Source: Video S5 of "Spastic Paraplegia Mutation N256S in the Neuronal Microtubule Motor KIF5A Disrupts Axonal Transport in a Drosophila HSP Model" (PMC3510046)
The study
The authors build a Drosophila model of hereditary spastic paraplegia type 10, a human disease linked to mutations in the kinesin-1 heavy chain KIF5A. They express normal or mutant fly kinesin heavy chain (Khc) in motoneurons and examine the larvae and their nerves.

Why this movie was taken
It belongs to a set of four genotypes filmed the same way. This one shows a segmental nerve in a living, anaesthetised larva expressing extra wild-type Khc in motoneurons (D42-Gal4 driver, 29°C). Mitochondria in these neurons carry mito-GFP. The single panel is false-coloured; no colour key is given, but black/blue is presumably dim and yellow/white bright. In the method, mitochondria in a 20 µm nerve segment were bleached before filming so that moving ones were easier to see; the position of that segment is not marked. Confocal stacks of 10 planes were taken about every 4.3 s (100 stacks in 426 s); whether each of the 70 frames is one stack is not stated. Playback is stated as 15 fps. No clock, scale bar or labelled direction to the cell body is visible.

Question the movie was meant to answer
How do mitochondria behave in the nerve of larvae expressing extra wild-type Khc: do they move, in which directions, how fast and how many?

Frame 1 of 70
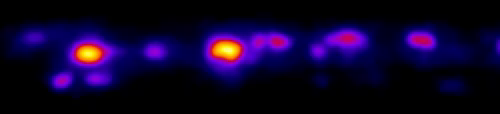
Motoneuron axons run through this segmental nerve from cell bodies in the ventral nerve cord to synapses on body-wall muscle, and mito-GFP marks the mitochondria they contain. From other work, axonal microtubules point their plus ends toward the synapse: kinesin-1, built around Khc and linked to mitochondria by Milton and Miro, carries them outward, while dynein returns them. Many mitochondria stay docked, supplying ATP and buffering calcium locally. Here the motoneurons make extra wild-type Khc, so the movie tests whether added normal motor leaves two-way traffic intact, boosts it, or disturbs it, for instance if adaptors become limiting. It also shows what overexpression alone does, for comparison with the mutant motor.

At the start, the axons hold roughly a dozen separate mitochondrial signals strung along the nerve. Two are much brighter than the rest and are probably large mitochondria or several lying too close to resolve; some dim ones may be small, or keep little GFP after bleaching. The gaps between them, probably cleared partly by the bleach, give travelling mitochondria a dark path. Elongated signals lie along the nerve, as expected for organelles aligned with microtubules. One frame cannot separate docked from moving mitochondria, and the direction to the cell body is unknown.

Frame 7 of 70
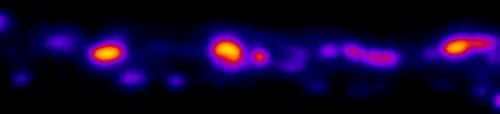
The motoneuron axons carry mitochondria both ways, so extra wild-type Khc has not blocked transport here. Most movers travel rightward: a pair beside the middle bright mitochondrion advances together then nearly stalls, while the elongated one continues to the right. Two mitochondria enter from the right against them. A bright one comes in by frame 2, hesitates near the edge until about frame 6 and then edges left; a dimmer one appears beside it, probably slips past it, and passes the elongated one on a slightly different line, probably on another microtubule or in a neighbouring axon. One direction is presumably kinesin-1 driven and the other dynein driven, but which is outward remains unknown.

Mitochondria also differ in pace. Near the nerve's lower edge, a fast one catches a slower one, overlaps it, and probably emerges ahead, so they are not simply drifting together. The left bright mitochondrion barely moves before starting rightward, perhaps as motors engage or an anchor releases. The middle one stays put, probably docked, while a smaller signal separates from its side; passage, release from a cluster and fission are all possible.

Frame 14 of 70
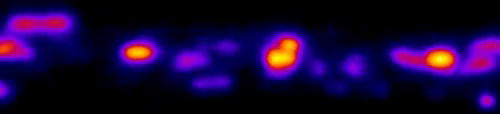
Transport in both directions continues, and mitochondria switch between pausing and running. The middle bright mitochondrion, which I called probably docked, was only paused: it sets off rightward after frame 9, then slows again, as if motors engaged or an anchor let go. The left bright one advances more slowly, with a pause.

The bright leftward traveller creeps, then speeds up sharply before almost stopping beside the middle mitochondrion. It may be meeting opposing cargo in the same axon, losing active motors or docking; their overlap does not show fusion. Another bright mitochondrion enters from the right and also heads left, so both presumed motor systems, kinesin-1 and dynein, are carrying large cargo.

On the left, new mitochondria enter moving rightward. One catches the mitochondrion ahead, and the two now form a twin-peaked signal. Along the lower edge, another pair closes up and moves on together, without visibly separating. Such bunching could reflect a slower leader, with contact or fusion unresolved.

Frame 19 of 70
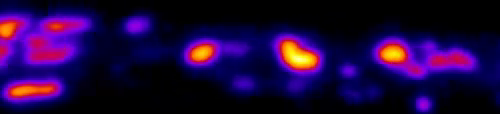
Traffic stays two-way, and mitochondria that meet mostly part again, so those contacts were passage or brief association rather than lasting fusion. The twin-peaked pair at upper left splits by frame 15: its leader runs rightward and then slows while its partner lags. The lower-edge pair I left as possibly joined also separates, with the front member pulling ahead.

Opposing cargo passes too. A dim mitochondrion appears to run left past the left bright one within about two frames, pause, then join the signals behind it, while the bright one keeps moving right. The next large leftward traveller overlaps an elongated mitochondrion, stalls during frames 16–18 and resumes, leaving the other to its right. Separate microtubules or neighbouring axons would explain this. The middle pair also slides slowly past one another, still overlapping.

More bright mitochondria enter from the left, probably from outside the bleached stretch. A small one at the lower edge starts leftward after a pause, showing that motor engagement is intermittent in both directions.

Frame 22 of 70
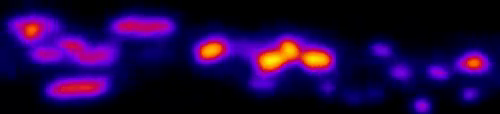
A large mitochondrion now makes a sustained leftward run, so the presumed dynein or kinesin-1 team on it works strongly despite the extra Khc. The traveller that stalled earlier crosses more than its own length per frame, disappears into the middle pair at frame 21 and apparently emerges on their left by frame 22 with little loss of pace. Opposing cargo therefore need not block it; separate microtubules or neighbouring axons would explain the passage. Meanwhile one member of the middle pair stays put while the other edges rightward, as if only one were held or lacked active motors.

Rightward traffic remains uneven. The elongated lower-left mitochondrion barely advances, jumps ahead between frames 20 and 21, then slows. Above it, another catches a slower leader and their signals join, with fusion unresolved. The twin-peaked signal at far right separates as its leader exits. The small lower-edge mitochondrion, after its short leftward run, pauses here with only small jitter, so its motors worked for a few frames and then disengaged or were held.

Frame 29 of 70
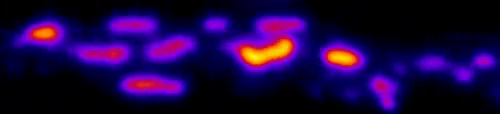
The motoneurons keep mitochondria moving both ways, but individual organelles still start and stop. The long lower-left mitochondrion advances each frame, runs faster to frame 28, then halts. The rightmost bright member of the middle group sits still until about frame 27, then pulls away rightward with increasing speed, as if its motors engaged or an anchor released.

The large leftward traveller, having come through the middle pair, now pauses just to their left. The bright mitochondrion behind it keeps moving right and overlaps it from frame 26; the two were separate until then, which supports passage through the pair. By frame 29 part of the joined signal stretches rightward across the small upper member of the middle pair, which has hardly moved and is probably docked.

Below this group, a dim mitochondrion runs right while the small lower-edge one finally runs left again. They meet by frame 27 and both almost stop, suggesting local docking or mutual obstruction, although separate axons remain possible. Along the top, an elongated mitochondrion passes above the bright group, leaving a smaller one behind; fission or separation of overlapping organelles would fit.

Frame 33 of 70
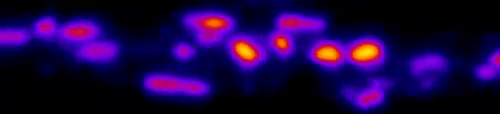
Moving mitochondria here run past a stationary neighbour, so one held organelle does not stop others. In the middle, a mitochondrion leaves the bright group by frame 30, lies over the small, nearly still one beside it, and by frame 31 has come out on its right, then stalls behind the mitochondrion that left earlier. The small one is left where it already was, so overlap and passage explain this better than a division. The bright mitochondrion at far left does come apart by frame 32, its leading part continuing right. Unequal motor pull could divide one organelle, but separation of overlapping ones is equally possible.

Rightward runs also bring mitochondria together. The elongated one along the top catches a nearly still dim one, and their signals combine and brighten, as overlap alone would do. The long lower-left mitochondrion restarts, then stops after frame 31, so its halt was a pause rather than lasting docking. Leftward traffic is sparse: a small signal appears at lower right in frame 30 and is gone from there by frame 31, when the lower-edge pair brightens, perhaps a fast leftward arrival.

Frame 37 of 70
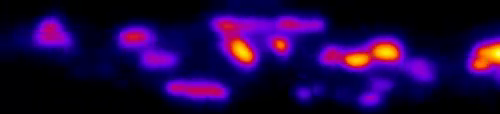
Transport remains two-way, and docked or paused mitochondria still become mobile. At left, the upper mitochondrion of a close pair accelerates rightward. Its lower neighbour starts a frame later, then outruns it, which suggests separate motor activation. The long lower mitochondrion waits until frame 35 before running again. Behind them, a newcomer from the left reaches a nearly still mitochondrion and their signals join, fusion unresolved.

Along the top, an elongated part emerges ahead of the combined signal and runs until it abuts another stationary mitochondrion. This favours my earlier overlap reading over lasting fusion. The two brightest right-hand mitochondria also close up: the rear one catches a slower leader and slows, as if obstructed, while the leader edges on.

Leftward transport is stronger than I last judged. Bright mitochondria enter from the right, and a smaller one advances, then stalls. A dim signal probably leaves the lower-edge group in a quick leftward step before stopping, consistent with intermittent motor engagement.

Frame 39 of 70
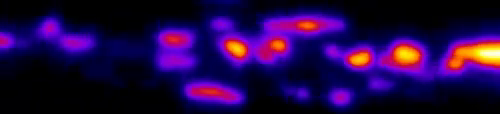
The axons keep traffic going both ways, mostly as short runs ending in stalls. Signals that had joined come apart again: at far left, one mitochondrion slides out rightward while its partner stays, so that contact, which I left open as possible fusion, was probably overlap or brief association. Behind them another enters from the left. Similarly, the leader of the bright right-hand pair pulls away by frame 38 and then stops, while its follower barely moves.

The middle bright mitochondrion gives off a dimmer component, which reaches its stationary right-hand neighbour by frame 39; passage of an overlapping organelle or fission would both fit. Along the top, the elongated signal advances and overlaps the one that had blocked it, leaving a small dim mitochondrion behind.

Leftward runs are just as brief. A lower-edge mitochondrion takes one long step and stops, and a small one steps ahead of the large bright arrival, halts and is caught, consistent with intermittent motor activity.

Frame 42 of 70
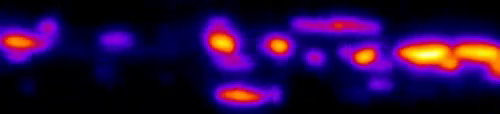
Mitochondria keep meeting, and in this dense traffic a meeting need not stop them. The dimmer component released by the middle mitochondrion passes its stationary right-hand neighbour, emerging beyond it by frame 41 and continuing right. It therefore did not fuse lastingly there, although its origin by fission or overlap is still open. At left, the lower member of a close pair again outruns its partner and slides under the middle bright mitochondrion, while the upper one merges with that signal, which creeps left.

The lower-edge mitochondrion takes a long leftward step by frame 40 and probably another by frame 41, when it meets the long rightward one. Their signal is twin-peaked, then compact and brighter, as overlap would produce; fusion is unresolved.

At right, large leftward cargo surges in by frame 41 and overlaps the nearly stationary bright mitochondrion, so exact identities are lost. Such strong bursts indicate that extra wild-type Khc has not suppressed transport in the direction opposite to most movers.

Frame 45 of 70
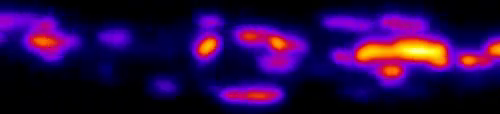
The axons are sorting apart cargo that had met, as mitochondria carried in opposite directions pull clear of one another. In the middle, one mitochondrion stretches out rightward from the bright signal, breaks free by frame 45 and abuts the next, while the compact remainder shifts left. Oppositely driven, overlapping organelles fit best, though fission remains possible. Below, a dimmer mitochondrion slips out rightward ahead of it.

The lower-edge signal fades by frame 45 as a dim one appears to its left, probably the leftward traveller emerging after a pause; that favours overlap over lasting fusion. The long top signal likewise separates into two that both creep rightward.

At right, the large leftward cargo extends forward, then joins the nearly stationary mitochondrion. A small piece drops clear from beneath the main body and steps leftward under it, still behind the cargo's leading tip, while other bright mitochondria follow, so leftward transport remains strong. On the far left, a cluster advances rightward but slows to a near stop by frame 45 as a newcomer closes in behind.

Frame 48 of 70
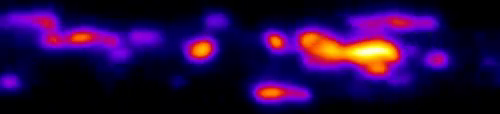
The motoneurons sustain a long leftward run here, not just brief steps. The dim mitochondrion that emerged from the lower-edge group covers nearly equal distances in each frame until it nears the left edge, consistent with continuously engaged motors and with passage rather than lasting fusion.

Rightward cargo remains intermittent. The stalled left cluster restarts, takes in the newcomer from behind, then strings out as its members advance unequally. The mitochondrion released from the middle joins its slower neighbour at frame 46. By frame 48 a compact signal remains there while bright signal lies ahead, so the follower probably passed it. The lower-edge mitochondrion waits until after frame 46 before running right.

On the right, the large leftward cargo keeps advancing and meets this rightward traffic head-on; their overlap hides whether either is blocked. A small mitochondrion behind it stalls after frame 47, and along the top a follower closes on a nearly still leader.

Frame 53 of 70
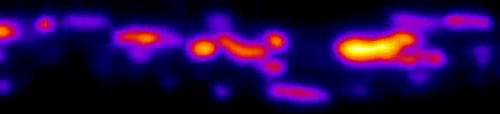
The head-on meeting resolves into two-way passage, so opposing cargo need not form a jam in these axons. From frame 49 an elongated mitochondrion extends leftward out of the bright overlap. It runs past the small, stationary mitochondrion by frame 52, then slows beside the next bright one. Meanwhile a compact mitochondrion continues rightward and probably crosses over the large leftward cargo, emerging on its far side by frames 52–53. Separate tracks or neighbouring axons would allow this, and the bright signal I assigned to the rightward follower probably included leftward cargo.

The large cargo only creeps left, while a small mitochondrion beneath it speeds up, breaks away by frame 52 and takes a still longer step by frame 53. Size alone does not set pace, since the elongated one also ran fast; the number of engaged motors or docking could.

Rightward transport stays intermittent. The left cluster's bright member advances unevenly, another bright mitochondrion enters behind it, and the top leader jumps away from its slower follower at frame 53, supporting overlap over lasting fusion.

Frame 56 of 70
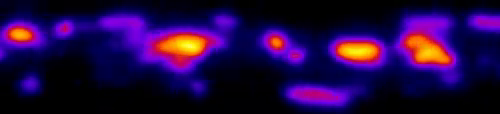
The axons keep converging opposing cargo without clearly stopping it. In the middle, the elongated leftward mitochondrion that had slowed beside the compact one presses over it by frame 54. The small one below takes a long leftward step, then progressively shorter ones, while mitochondria on their left advance rightward. All overlap by frames 55–56 in one bright signal, so blockage, passage and fusion cannot yet be told apart. The small mitochondrion they left behind stays put throughout, so it is probably docked or lacks active motors.

The large right-hand cargo divides by frame 55: one body barely moves, while the other edges rightward. Separation of overlapping organelles under unequal pull seems likelier than fission. By frame 56 a small mitochondrion appears to the left of the stationary body, probably having run leftward out of its signal.

Rightward motor engagement is still unsynchronised: the upper-left dim mitochondrion speeds up and its small follower starts only after frame 55, while the bright newcomer behind them slows.

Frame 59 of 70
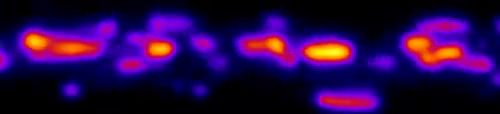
The axons resolve this meeting into two-way passage too. From frame 57 a mitochondrion stretches out rightward, separates by frame 58 and reaches the small, stationary one beyond. The elongated mitochondrion draws out leftward, then by frame 59 jumps roughly its own length to abut the bright newcomer, leaving a compact one behind. This argues against a jam or lasting fusion, and the speed-up after separation could mean its motors were held back during contact, although separate tracks remain possible. The small leftward traveller takes one long step and nearly stalls.

The large right-hand body I called nearly immobile was paused: it moves leftward with growing steps, so its motors regained pull or a tether released. Its former partner edges further right and begins to separate from its neighbour by frame 59.

Elsewhere rightward transport predominates: the long lower-edge mitochondrion and most along the top advance in each frame, while a dim lower-left one speeds up after frame 57.

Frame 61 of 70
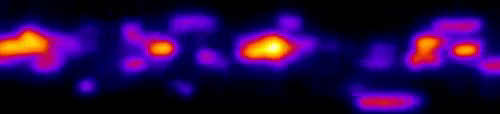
The axons maintain two-way traffic, and the big leftward mitochondria run strongly. At far left, the elongated one crosses the bright newcomer, which stays nearly in place, and reaches the left edge by frame 61, so it was not held up by contact. The large mitochondrion's leftward run carries it onto the middle pair by frame 60; the overlap grows more compact, and passage, docking and fusion are all possible.

The right-hand group separates. The former partner breaks free rightward by frame 60, while the two left behind appear to slide past each other by frame 61, the upper rightward and the lower leftward, suggesting opposite net motor pull on separate tracks or axons. The compact mitochondrion between the left and middle groups hardly moves, so it is probably paused or docked.

Several movers in both directions take longer steps into frame 61, including the long lower-edge one. Synchronous motor activation is unlikely; uneven frame spacing could explain it and would weaken readings of single-frame speed-ups.

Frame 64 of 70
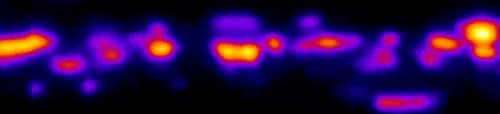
The axons resolve the middle overlap mostly by passage: the large leftward mitochondrion draws out by frame 62 and then nearly stalls, while an elongated one runs right and slows by frame 64. The small stationary one reappears unmoved between them, strengthening the case that it is docked. The leftward body is now twin-peaked, so it may include a second mitochondrion.

Leftward transport also includes a sustained run. Along the lower edge, a small mitochondrion probably takes three long steps, briefly brightening a stationary one at frame 63 and emerging beyond it. Above, another takes two long leftward steps past a dim rightward mover, then stops. Because the lower runner keeps its pace into frame 64 while several others slow, uneven frame timing cannot be the whole explanation, and motors or tethers probably act on each organelle separately.

At right, bright cargo enters heading left. The lower member of the nearby pair shifts right and then stops, so its apparent leftward slide was not a sustained run.

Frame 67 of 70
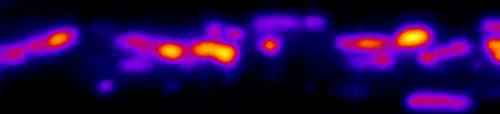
The axons still carry mitochondria both ways, and moving ones slip past a docked neighbour. A small one probably makes a sustained leftward run of long steps: it enters the elongated rightward mitochondrion's signal at frame 65, briefly brightening it, appears beside the small docked one at frame 66 and lies well to its left by frame 67. The docked one barely shifts, so neither tethering nor a missing motor on one organelle closes the route.

The twin-peaked body that had nearly stalled creeps left again while a dim mitochondrion runs right above it, so that stall was a pause. At right, the largest mitochondrion runs left in shortening steps until it abuts the rightward elongated one; blockage and passage are undecided. Its overlap with neighbours obscures their identities.

At far left, a front part pulls rightward from the bright signal, with fission or separating organelles both possible. The long lower-edge mitochondrion lengthens its steps rightward, consistent with stronger net motor pull.

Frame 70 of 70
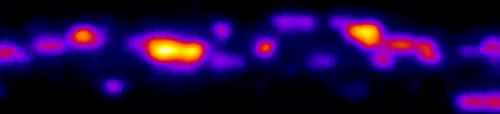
The axons again let opposing cargo through, now settling the right-hand meeting I left undecided: the largest mitochondrion hesitates in frame 68, runs left over the elongated one, and by frame 70 lies beyond it while the elongated one emerges to the right. Passage fits best, probably on separate microtubules or in neighbouring axons. A dim mitochondrion beneath them also breaks away leftward, then slows.

In the middle, the twin-peaked body creeps left onto the compact bright mitochondrion, as a dim one moves right into the same signal; docking, passage or fusion remain possible. The small docked mitochondrion still barely shifts. The long lower-edge one, by contrast, runs right in nearly equal steps, consistent with continuously engaged motors.

Overall, these neurons sustain two-way transport with frequent pauses despite extra wild-type Khc. Whether it changes speed or number requires scale, timing and control nerves, and outward direction remains unknown.

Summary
Motoneuron axons supply distant synapses by hauling mitochondria along microtubules; from other work, kinesin-1 (Khc) drives outward runs and dynein returns. With extra wild-type Khc, mito-GFP mitochondria moved both ways throughout, mostly rightward. If each frame is one stack, the movie spans about 300 s.

Early on (frames 1–14, about 0–56 s), roughly a dozen signals lay along the nerve, and a bright one that seemed docked set off after frame 9. A bright leftward traveller ran fast, then stopped beside it at frames 13–14. More mitochondria then entered from both ends (frames 14–42, to about 176 s), raising detectable signals to about twenty or more, as expected if traffic refills a bleached stretch. Large leftward cargo arrived around frame 41. In later head-on meetings (frames 48–70, about 200–300 s), opposing mitochondria usually emerged on each other's far sides, so meetings rarely became lasting blocks. One long lower-edge mitochondrion crossed most of the field rightward with pauses. The early traveller that stopped is very probably the small one that then stayed almost put to the end, drifting only about 5% of the field: a fast run ending in docking.

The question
The movie answers partly. Mitochondria clearly move in both directions: rightward in frames 7, 22–29 and 64–70, leftward in frames 10–13, 20–22, 45–48 and 57–70. Rightward movers are more numerous, but leftward runs include large mitochondria. Pace varies: fast leftward runs cover about a tenth of the field per frame, whereas the long lower-edge mitochondrion averages just under 2% rightward, pauses included. Real speeds cannot be given without a scale and confirmed frame timing, and overlap makes counts unreliable. The docked fraction cannot be judged, because bleaching hides docked mitochondria; in other larval motor axons about 64% are stationary (PMC4705540). Outward direction is unmarked. The sibling control nerve shows a similar two-way, mainly rightward pattern, and the two mutant-Khc nerves show far fewer signals. So extra wild-type Khc does not abolish transport, while mutant motor goes with sparse traffic; one nerve per genotype cannot exclude smaller effects.

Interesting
First, opposing mitochondria pass each other, and the docked one is passed repeatedly (frames 29–31, 38–41, 48–53, 59–67). Separate microtubules or neighbouring axons could explain it. I am confident of passage, but not of a shared axon. Labelling single motoneurons would test this.

Second, the largest, brightest late travellers mostly run left (frames 41–42, 57–61, 67–70), while many rightward ones are dimmer. Bright leftward travellers also occur in the control nerve, so this is probably not caused by extra Khc. Returning mitochondria could differ in size or fusion state, but clustering or uneven bleaching could mimic this, and the two brightest at the start ran right. I am unsure; super-resolution of unbleached nerves with known orientation would test it.

Third, neighbours start and stop independently (frames 33–37), and one can slide out of a joined signal while its partner stays. This suggests motors or tethers regulated per organelle. Overlap explains at least one apparent split, because the piece "left behind" (frames 29–31) was already there. Fission and fusion do occur between moving and stationary mitochondria in larval motor axons (PMC4705540), so some contacts may be real. Photoactivating single mitochondria would reveal content sharing or division, and reducing Miro, Milton or syntaphilin-like anchoring, if present in flies, would test control of pausing.

